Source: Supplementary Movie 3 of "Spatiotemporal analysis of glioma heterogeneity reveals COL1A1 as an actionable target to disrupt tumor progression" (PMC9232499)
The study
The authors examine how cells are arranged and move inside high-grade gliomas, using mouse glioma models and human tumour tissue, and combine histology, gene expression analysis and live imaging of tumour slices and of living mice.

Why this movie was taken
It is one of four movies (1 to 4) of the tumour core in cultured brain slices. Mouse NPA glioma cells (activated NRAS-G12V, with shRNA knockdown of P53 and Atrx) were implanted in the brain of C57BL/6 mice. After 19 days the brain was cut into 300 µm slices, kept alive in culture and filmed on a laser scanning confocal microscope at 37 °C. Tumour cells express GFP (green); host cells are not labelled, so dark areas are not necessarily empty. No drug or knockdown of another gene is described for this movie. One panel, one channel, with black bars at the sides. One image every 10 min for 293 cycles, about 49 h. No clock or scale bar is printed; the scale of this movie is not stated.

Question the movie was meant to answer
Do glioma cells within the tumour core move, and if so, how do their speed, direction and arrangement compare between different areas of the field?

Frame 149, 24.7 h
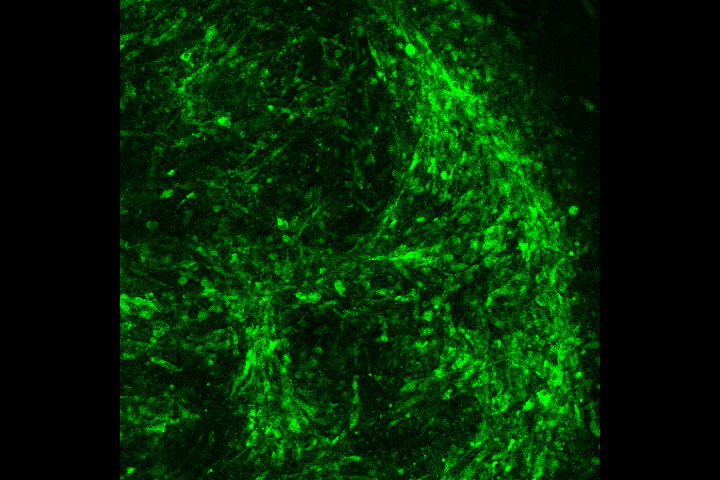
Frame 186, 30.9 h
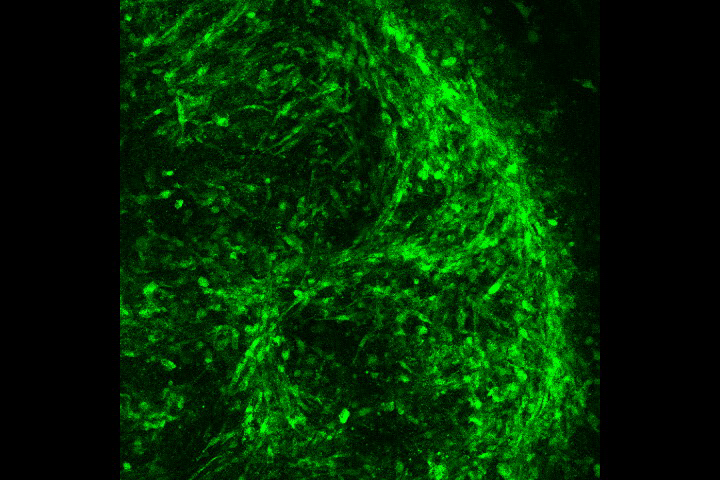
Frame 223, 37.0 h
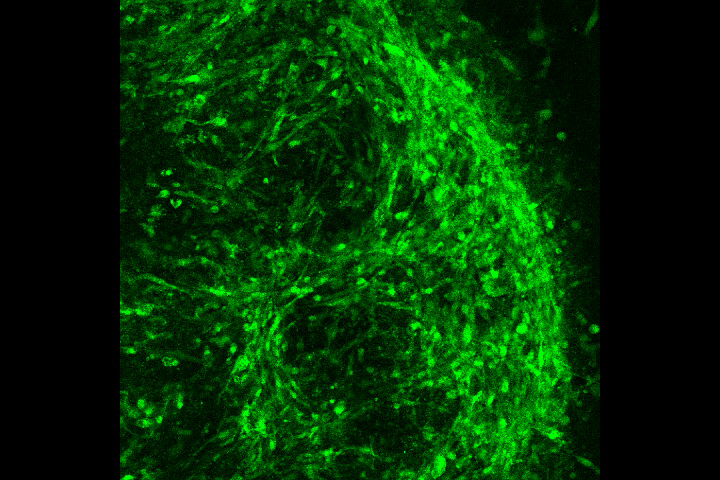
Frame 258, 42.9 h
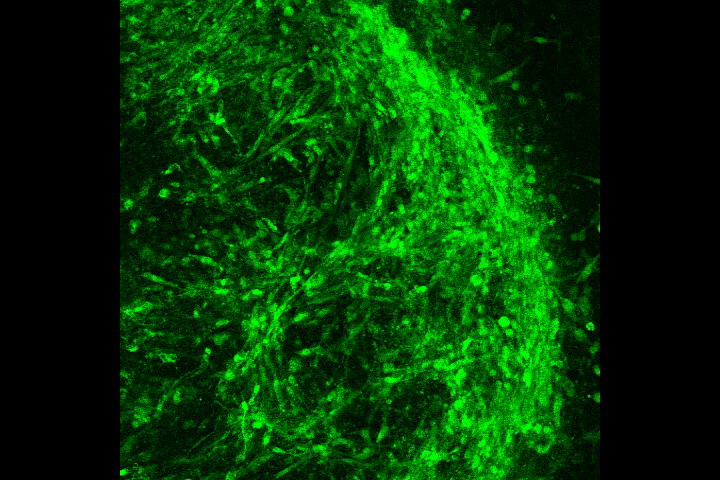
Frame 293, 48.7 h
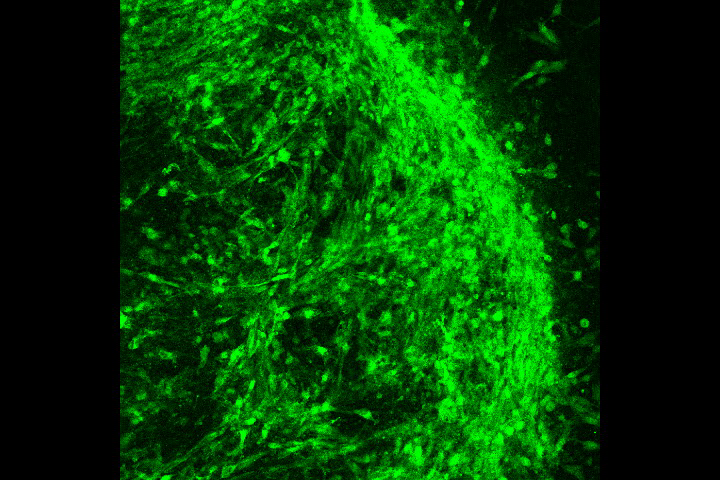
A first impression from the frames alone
Aligned cells wrap around cell-poor domains, giving ring-like order as well as straight streams. From about 22 to 31 h elongated cells beside the apex follow a curved path along the rim of the sparse domain, and from about 34 to 40 h aligned cells also rim the lower pocket, leaving both as rounded, darker islands with largely tangential neighbours. Elongated cells in active nematic systems are known to align along boundaries and to form defects or vortices. The notes treat the pocket rim and the sparse-area alignment separately; a shared geometric rule could explain both. Whether the cells circulate, or are only oriented tangentially, is not resolved.

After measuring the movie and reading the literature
Glioma cells partly edge two dark patches
In one living slice of mouse brain tumour, elongated cancer cells lay along part of the edge of two cell-poor patches for some hours, without forming lasting closed rings and with no detectable net circling, most likely because streams of cells bend past gaps.

What cannot be tested comes first: host cells, vessels and necrosis are unlabelled and there is one plane, so what fills the islands, and why cells align there, is not shown.

The first reader saw elongated glioma cells wrapping two cell-poor islands. The islands are not tile seams; cells at their rims are visibly elongated along the edge, and others lie inside or cross them.

Around the upper island, tangential order rises from 0.153 at the start to 0.267 at frame 190 and falls to 0.083 by frame 271; around the lower it rises from 0.058 to 0.220 at frame 217. The peaks match the reader's times, but the upper order was already present at frame 1. The upper centre was picked from the maximum, and the darkest point gives weaker values. Against texture with the same spectrum but random phases, the upper island stands out at frames 166 and 206 (0 of 30 surrogates as strong); the lower does so only at 206 and is not clear against its own contour null. So one of two islands is secure.

The pattern is partial: nine and eight of twelve sectors are tangential at the two peaks, and the director seldom makes the full turn of a closed ring. Net circulation in the claimed window did not differ from random sites, whereas an artificial 0.3 px per frame was recovered. Two-way traffic looked raised at first, but noise alone gave much of that excess; persistent tangential motion stood out in only one of eight island-windows, so it is unresolved.

Three other core movies were opened. All have fibres along brightness edges, but tangential order stronger than surrogates appeared in one of twelve windows, against three of four here. In 18 of 20 windows over all four movies, straight edges showed stronger alignment than edges enclosing dark areas. I favour the plain account that streams curving or meeting round a gap give it tangential neighbours. The upper island's growth in order, and stronger alignment on dark- than bright-enclosing contours in 16 of 20 windows, leave room for true anchoring.

The source figure of this movie outlines swarm and flock zones around the sparse areas but measures no rim order; nor do the other core-movie figures. The nearest paper opened reports nematic order, half-integer defects and lower cell density at defects in gliomas, and an older one cites "swirls" in brain tumours. What is left as new is the time course at two islands in one slice: a modest new case of a known kind.

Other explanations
1. Boundary anchoring of an active nematic by a real inclusion (vessel, necrosis, host tissue), about 18%. FOR: upper T strengthens while its centre stays near half the field mean; dark-enclosing contours beat bright-enclosing ones in 16 of 20 windows; surrogate test. AGAINST: cells lie in and cross the islands, order at the upper decays by frame 271, strong rings absent in 3 of 3 other movies. Untestable without other labels.
2. Half-integer topological defect with a low-density core, about 10%. FOR: winding +1/2 is common; lower density at defects reported in glioma culture. AGAINST: winding changes when the centre moves 8-16 px.
3. Rotating vortex, about 2%. AGAINST: net circulation within about 1.4 SD of random sites in the window while the positive control is recovered. Two-way rim traffic is not excluded.
4. Illumination, compression or noise artefact, about 3%. AGAINST: no seams, synthetic null near zero, visibly elongated rim cells.
5. Focus drift or overgrowth of the slice surface, about 2%: could change which layer is seen and so the timing; not testable in one plane.

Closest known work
Nearest, opened: PMC12247727 (preprint). Same: mouse NPA and human gliomas as nematics with +1/2 and -1/2 defects, low-order surfaces sometimes linking vessel interfaces, 7-11% lower cell density at defects in culture. Differs: no tangential rim around cell-poor islands in a live slice in the parts read. Left as new: only the time course of partial rim order at two islands in one slice.
PMC7244185 (opened by keyword): elongated model cells form flocks and streams; cites a 2015 abstract titled "Streams, swirls, and neurospheres", so swirls in brain tumours were already named.
PMC11095212 (opened by keyword): oncostream formation and disassembly; no ring order in the passages found.
Abstracts only, not opened: PMC8767198 (spindle cells and defects in bounded geometries); PMC7357833 (contact guidance from gap avoidance); PMC8478414 (fibroblasts can align radially at a boundary, so tangential is not automatic).

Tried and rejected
Ring-grid script printed nothing; redone. Raw winding was unstable with radius; replaced by sector-averaged winding with a 5x5 jitter of centre. Net vortex not supported in the window; the strongest circulation, upper -0.056 px/frame at frames 60-130 (about 2 SD), predates it and is one of ten tests. Apparent two-way rim motion was mostly matched by a noise control. Closed +1 ring rejected as the usual state. Tile seams rejected. A common rule giving strong rings round dark areas was not supported in the other core movies.

